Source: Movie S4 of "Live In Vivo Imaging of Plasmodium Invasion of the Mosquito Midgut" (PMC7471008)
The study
The authors mount whole, live, blood-fed Anopheles gambiae females (head, wings and legs removed) and film the midgut through the cuticle by confocal microscopy, to follow malaria parasites (Plasmodium berghei ookinetes) at the gut wall and the behaviour of the gut cells.

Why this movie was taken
It is part of the caspase experiments. Before infection, mosquitoes were fed NucView488, a substrate that gives green fluorescence when cleaved by caspase-3, an enzyme linked to apoptosis. They then fed on a mouse infected with P. berghei-mCherry. Green is the caspase signal, cyan the midgut, red the ookinetes; the dye behind the cyan channel is not stated for this movie. Caspase imaging began about 24 h after the blood meal, at about 22°C, with z-stacks (1 µm steps) every 5 min. The printed clock runs from 0 to 1 h; its zero point is not stated. Single panel, apparently a side (XZ) view, although not labelled as such. Scale bar 10 µm.

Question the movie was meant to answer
Does the caspase signal in midgut cells change over time in an infected midgut, and if so where and how?

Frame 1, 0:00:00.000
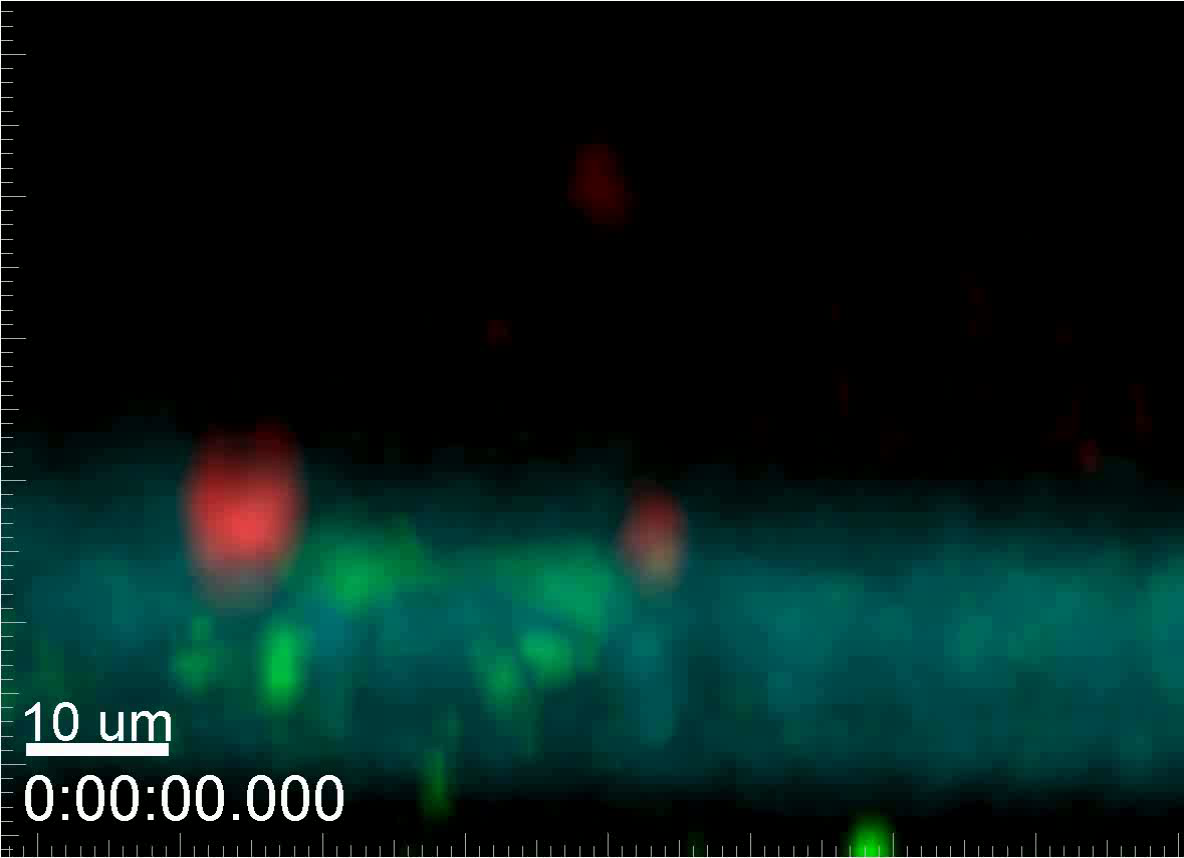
The mosquito midgut wall is a single layer of enterocytes, with microvilli facing the blood meal and a basal lamina facing the haemolymph. It digests blood and is also the barrier an ookinete must cross to become an oocyst on the basal side. In other work, invaded enterocytes often become damaged, activate caspases and are pushed out into the lumen while neighbours close the gap. NucView488 probes that response: caspase-3-like cleavage frees a dye that binds DNA and fluoresces, so signal accumulates where the enzyme has been active.

Here the epithelium is a continuous band roughly 20–25 µm thick. Two mCherry ookinetes sit at or partly within one face, probably the luminal one, since a fainter parasite signal lies well beyond it; the view cannot prove they are inside cells. Caspase signal is already present and patchy: broad patches lie between the two parasites, with compact foci deeper in the wall, while the stretch farther from them is nearly negative. That fits a local response to invasion, but one frame cannot show cause. The compact foci could be labelled nuclei or fragments, and the bright spot outside the basal side may be unrelated tissue or autofluorescence.

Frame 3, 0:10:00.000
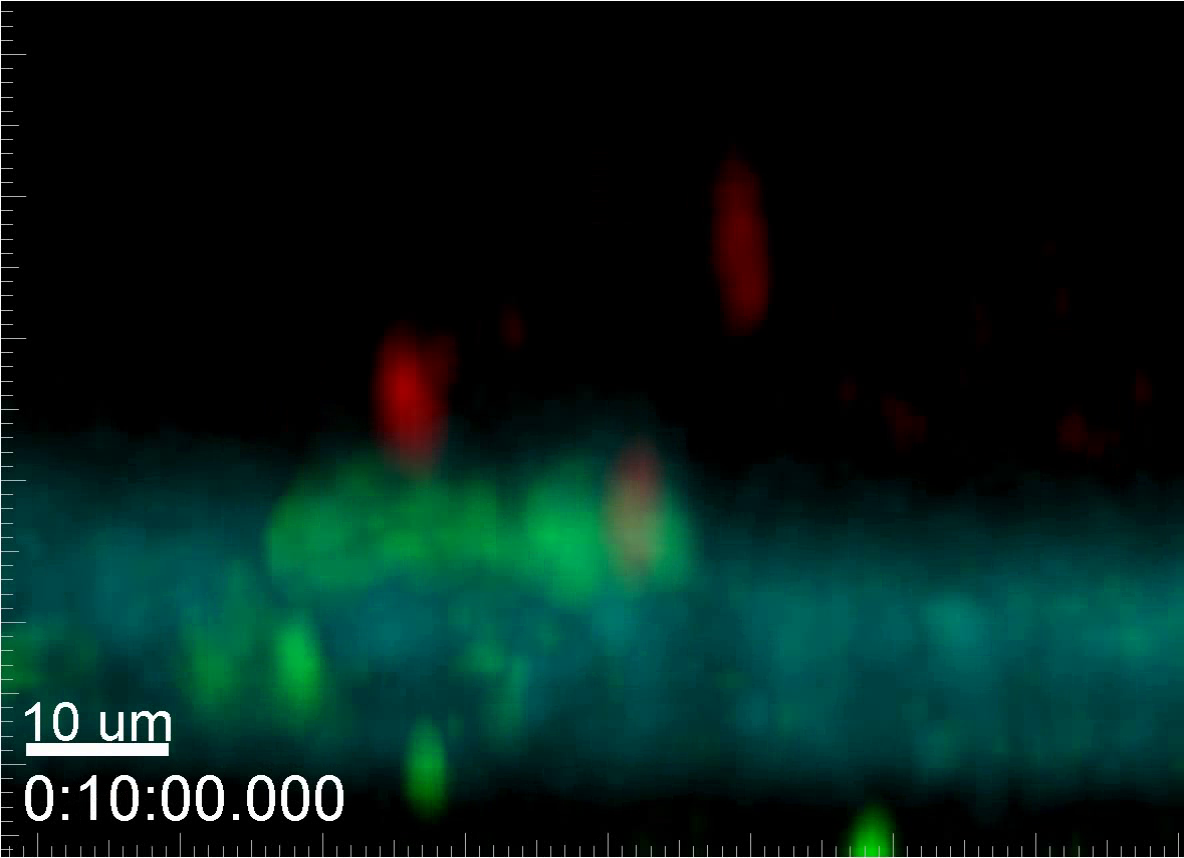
The caspase response spreads within the luminal half of the wall. The two broad patches between the parasites have joined into one domain about 30 µm long and 10 µm thick, most of it filling in during the second five minutes. It now surrounds the second ookinete, which has barely moved, and the luminal surface there bulges slightly. Compact foci nearer the basal side persist, so the whole tissue has not simply shifted. Such rapid spread probably reflects more substrate cleavage in one or a few enterocytes, with early swelling or extrusion possible; cells moving into view could add to it. Because the signal fills areas much larger than a nucleus, it may not be confined to intact nuclear DNA.

The first ookinete leaves the surface, elongating and tilting before ending about 12 µm along and 8 µm farther outward, above the caspase-positive domain. That suggests active gliding, though movement of damaged tissue could contribute. The distant parasite has also moved and reoriented, so parasites remain motile outside the wall.

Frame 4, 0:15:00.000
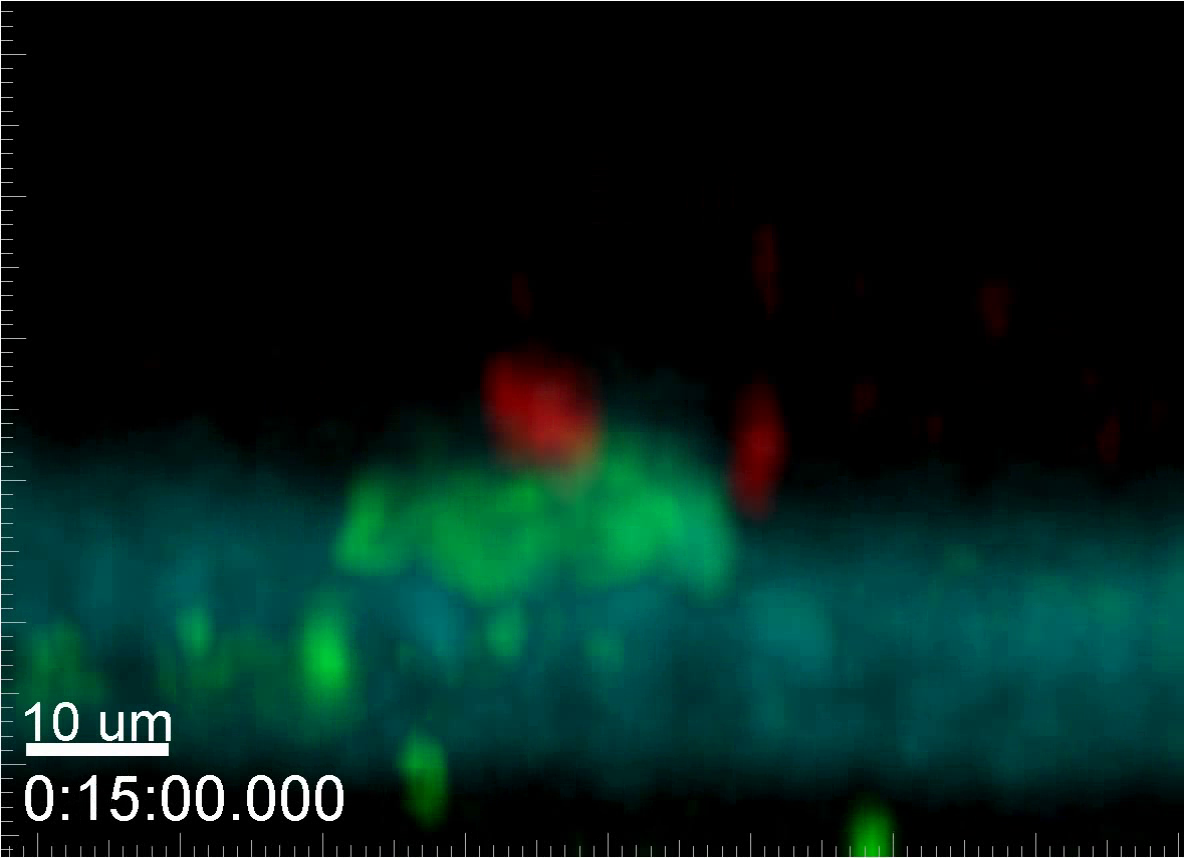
The caspase-positive domain stops lengthening but keeps gaining signal, by about a fifth in five minutes, and is reorganised. It is about 28 µm long, looks lobed, and pushes up at the end near the second parasite's former position, where the epithelium now projects about 7 µm beyond the neighbouring luminal surface. Its edges shift along the wall by about 3–5 µm, while the compact foci at mid-depth move about 2 µm and the most basal one hardly at all. The luminal material is therefore moving relative to the tissue beneath it. Swelling or protrusion of damaged enterocytes toward the presumed lumen would explain the rise; the lobes could be separate cells or blebs. Caspase-negative tissue lies underneath, and no cell has visibly detached.

No ookinete is now embedded where the second one was, yet caspase signal remains there, as expected if the freed dye outlasts contact. One parasite rests in a notch of the domain, probably the first after gliding about 10 µm. Another sits at its far edge, either the second having left or the distant one having descended; five-minute sampling cannot tell which.

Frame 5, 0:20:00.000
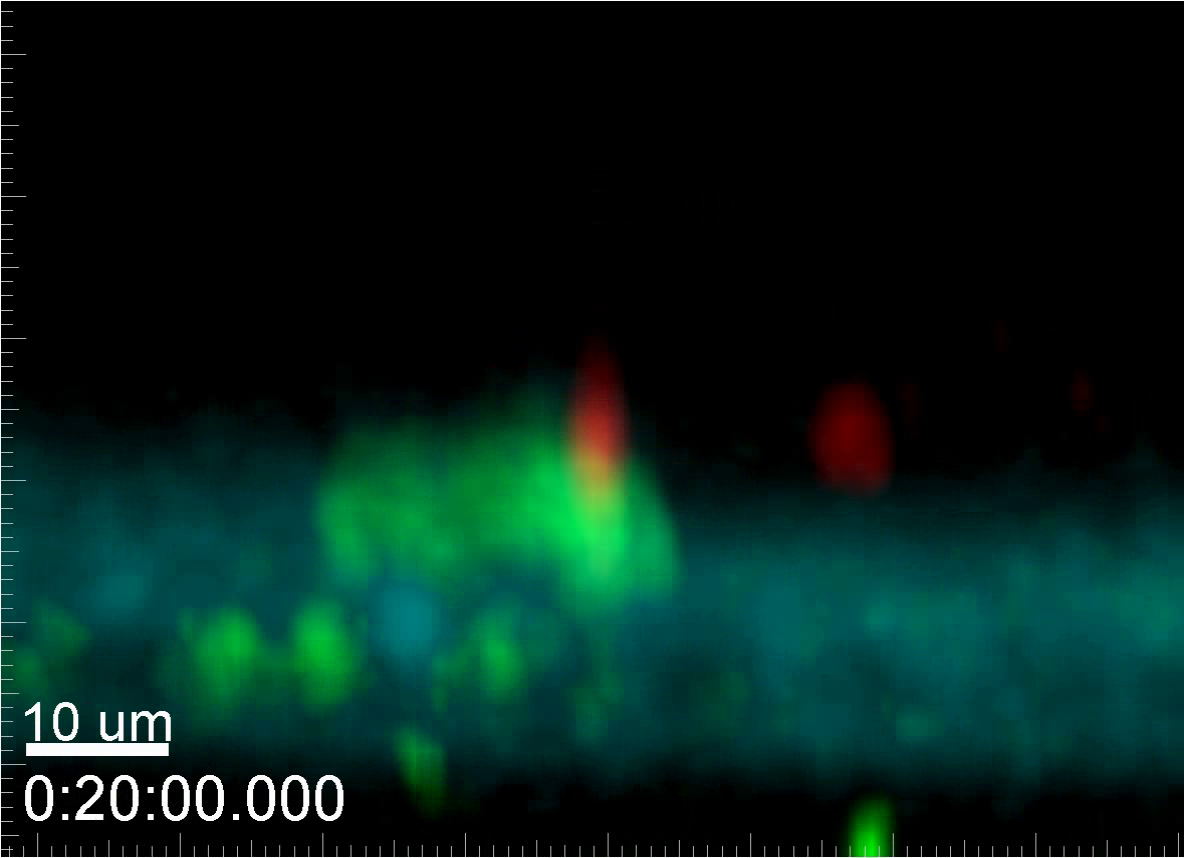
The caspase response intensifies as the labelled material becomes more compact. The domain shortens along the wall from about 28 to 26 µm, mostly by drawing in its far edge, and thickens by about 1.5 µm, yet its total signal rises by about a third while the midgut label stays level. Contraction or rounding up of damaged enterocytes could explain the shape, but compaction alone would not add signal, so further substrate cleavage is likely, unless more labelled cell has moved into view. The lobes merge again within five minutes, so they were probably not stable fragments. The bulge projects about 7–8 µm beyond the neighbouring surface, but no cell has detached.

The ookinete in the notch, if it is the same one, has moved about 4 µm and turned on end, with its lower part overlapping the strongest caspase signal. It may be probing or entering a caspase-positive cell, although overlap in depth and axial blur could give a similar view. The other parasite lies about 6–7 µm farther along, over caspase-negative tissue, which fits continued gliding along the surface.

Deeper in the wall, two foci have brightened while the outermost basal spots stay nearly fixed. This could reflect caspase activity in more cells, or labelled material moving into view.

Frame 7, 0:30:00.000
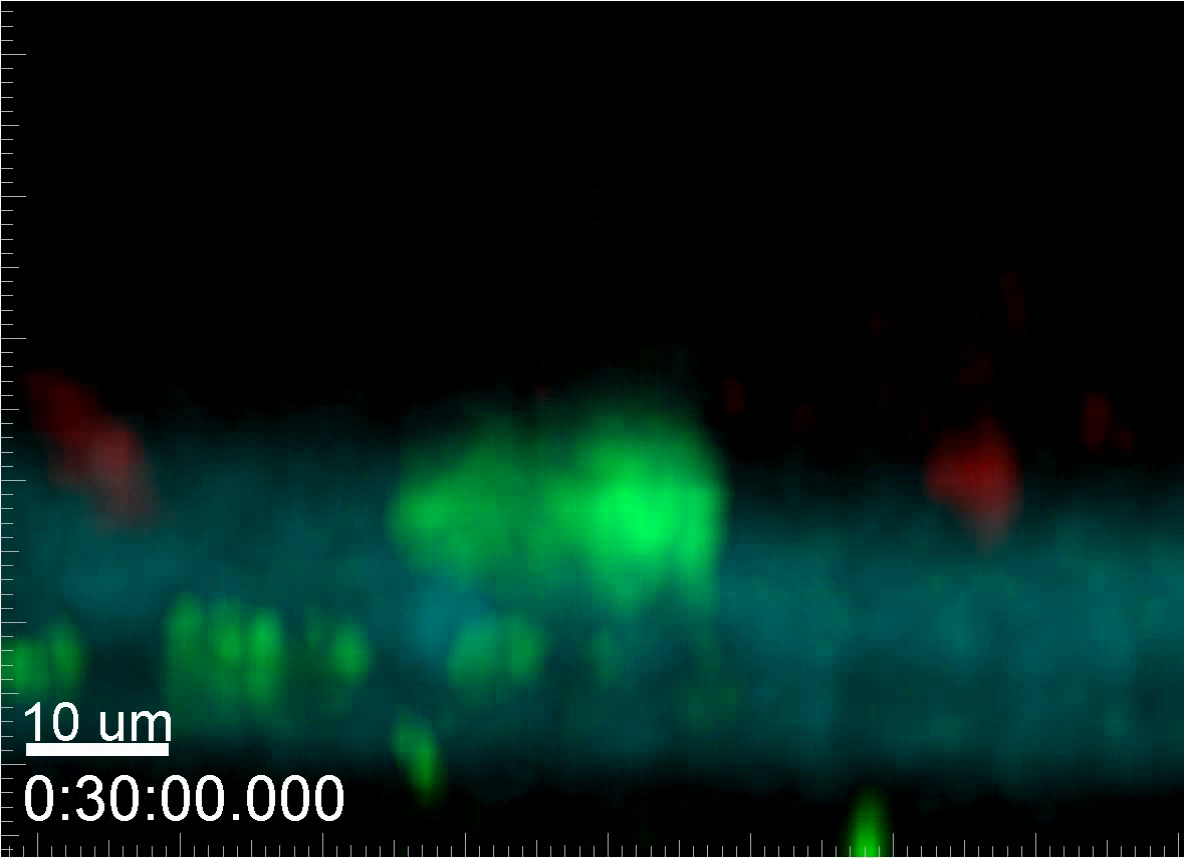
One ookinete drives deeper into the caspase-positive material, then is no longer there. In the first five minutes its body sinks about 6 µm, and its leading tip reaches the lower edge of the labelled domain, strengthening the earlier idea of entry, though depth overlap is still possible. By 0:30 its mCherry signal is gone from that site and none appears on the basal side, so completed crossing is not shown. A parasite now lies across the luminal edge almost 40 µm away; it could be a newcomer, or the same one gliding at about 7–8 µm/min, close to the 7 µm/min reported for ookinetes in a mosquito midgut (PMC4286792).

Caspase signal beside the entry site brightens while the parasite is there and stays bright after it leaves. The whole domain gains only about a tenth, so this is mainly local cleavage in a damaged enterocyte or a concentration of labelled material. The domain shortens slightly, to about 24 µm, shifts about 4 µm along the wall and still projects about 7 µm toward the lumen. A round caspase-negative body that is rich in the midgut label, probably a nucleus, moves partly with it while the basal spots stay put. The wall is therefore shearing as well as bulging. The other ookinete advances about 9 µm and dips its tip into caspase-negative epithelium.

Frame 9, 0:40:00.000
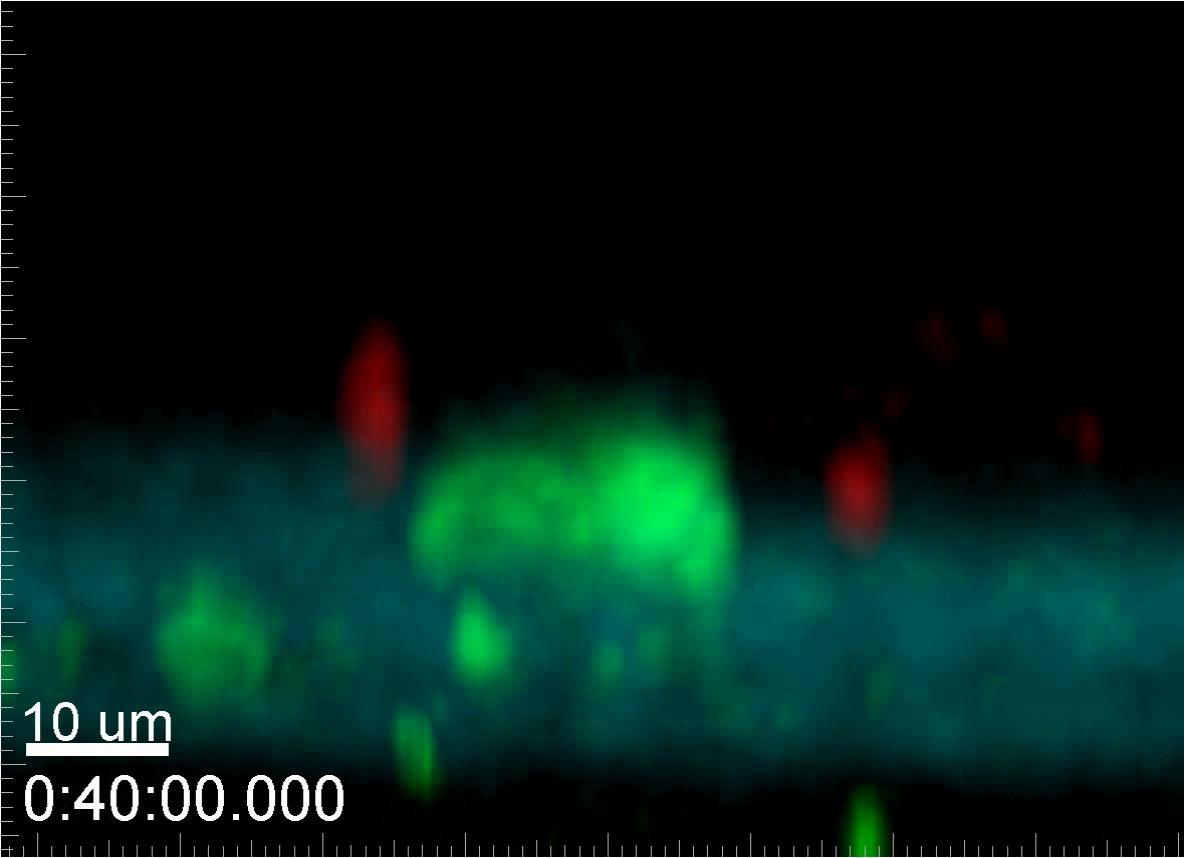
The caspase response reaches a plateau in the luminal half of the wall. Its total signal gains slightly by 0:35, then falls back to its 0:30 level by 0:40. The labelled domain stays about 23 µm long and drifts only about 1 µm. It still projects about 7 µm toward the lumen with its lower part within the wall, so neither protrusion nor spread to neighbouring enterocytes has advanced visibly in these ten minutes.

Deeper in the wall, the signal seems to consolidate. The focus beneath the domain brightens into a compact body about 4 µm wide, while a streaky cluster farther along becomes one rounded body about 8 µm across and its flanking spots fade. Dye binding in condensing nuclei could do this, but the nuclear-looking body rich in midgut label drops from view over the same ten minutes, so the part of the wall being seen has probably changed and new caspase activity need not be involved.

Both ookinetes keep moving and neither enters the wall fully. One pivots almost in place, then travels about 17 µm toward the domain and stands upright, with only its tip at the luminal edge. The other reverses and returns about 8 µm toward the domain, its tip still at the luminal surface. Its earlier dip therefore looks like probing rather than committed invasion. Two parasites approaching could suggest attraction, but chance gliding explains it equally well.

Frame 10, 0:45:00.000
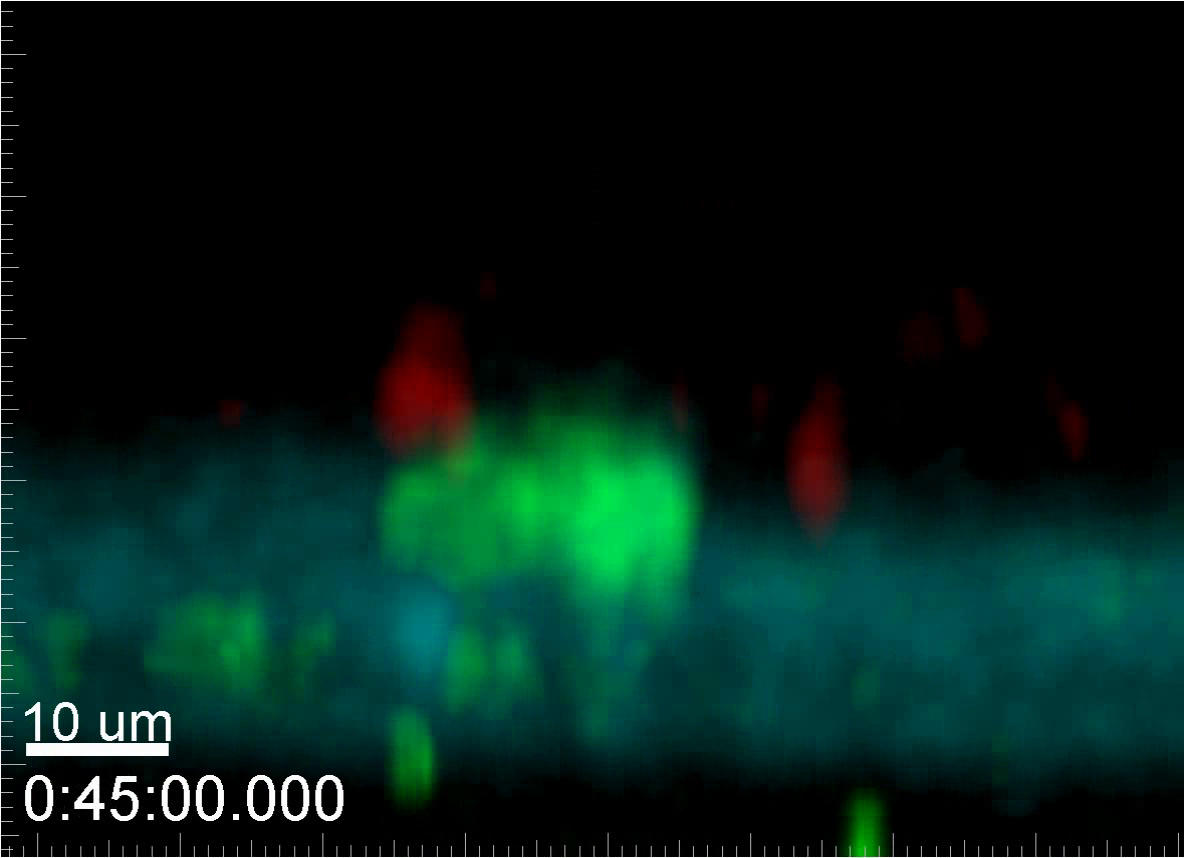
The caspase-positive cells neither spread nor detach; the gut wall mainly shears beneath its lumen. The labelled domain keeps its length of about 22–23 µm but slides about 2.5 µm along the wall, while the basal spots hardly move. A faint extension now runs basally from its brightest part, perhaps the narrow base of a damaged enterocyte still anchored in the wall, although axial blur could contribute.

The farther ookinete moves about 3 µm with the domain and keeps the same gap from it, so it was probably carried by the tissue. The other moves about 3–4 µm the opposite way, which suggests active gliding, and its tip now overlaps the domain's luminal edge. It is touching or probing caspase-positive material, but has not clearly entered.

The deep consolidation seen at 0:40 reverses: the rounded body becomes granular, and the compact focus gives way to two dimmer ones beside the caspase-negative, probably nuclear, body, which has come back into view with its strong midgut label. Gut motion or a changing view now explains it better than condensing nuclei.

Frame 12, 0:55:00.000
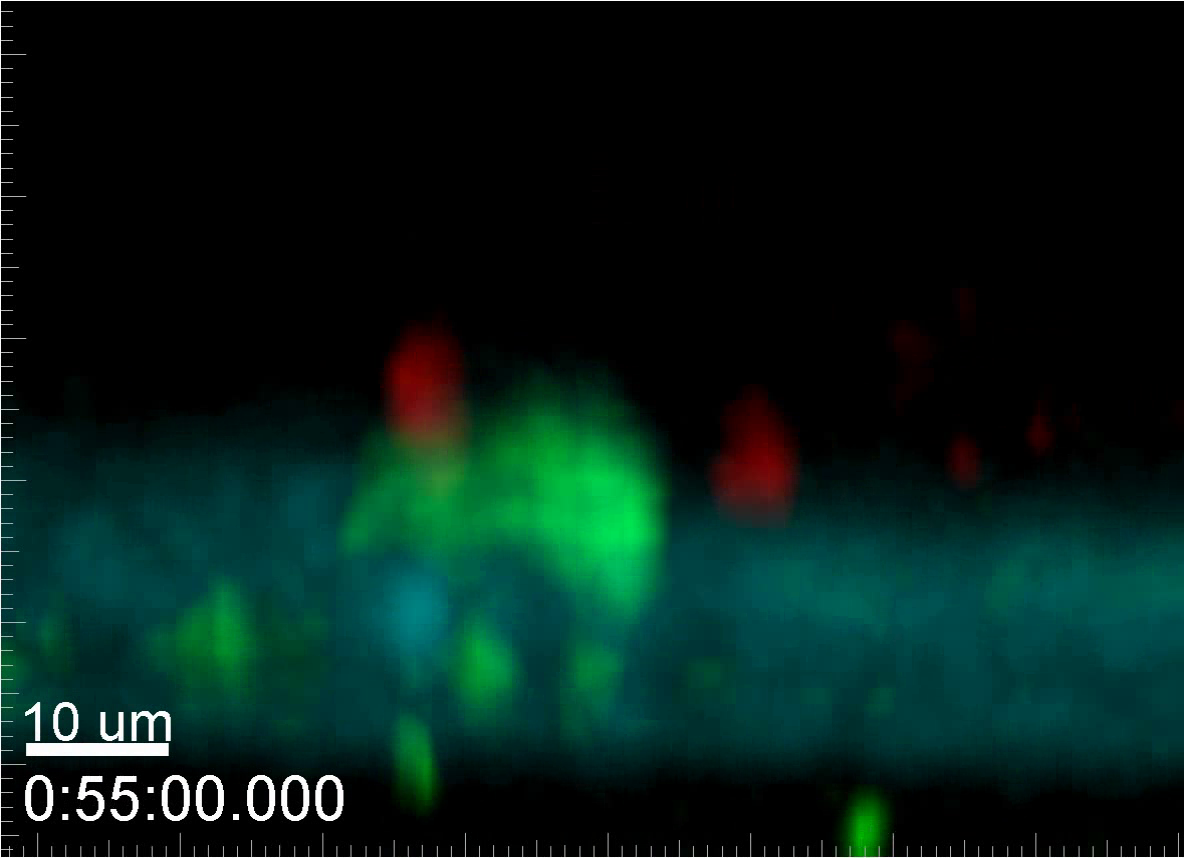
The caspase signal begins to fade while the labelled tissue bends and shears. Over these ten minutes the domain loses roughly 15–20% of its signal, while the midgut label outside it falls by only a few per cent, so general bleaching is not enough. Less fresh cleavage with dye leaking away could explain it, as could labelled material turning out of view. For five minutes the domain stays put. It then slides about 3 µm along the wall and changes from a block to an arch over caspase-negative tissue, still about 22–23 µm long, projecting toward the lumen but not detached. The nuclear-looking body beneath follows only part of the way and the basal spots barely move, so luminal tissue again shifts most, probably through gut contraction.

The nearer ookinete hardly moves along the wall as the domain slides beneath it. Its tip now overlaps labelled material farther from the domain's edge, so tissue movement explains much of this apparent advance; entry remains unproven. The other ookinete first tilts and closes its gap from about 6.5 to 4 µm, suggesting active movement, then nearly keeps that gap as the tissue shifts, so it was probably carried. Its tip rises slightly, with no sign of invasion.

The faint basal extension now looks like a separate deep focus, weakening my reading of it as an anchored cell base.

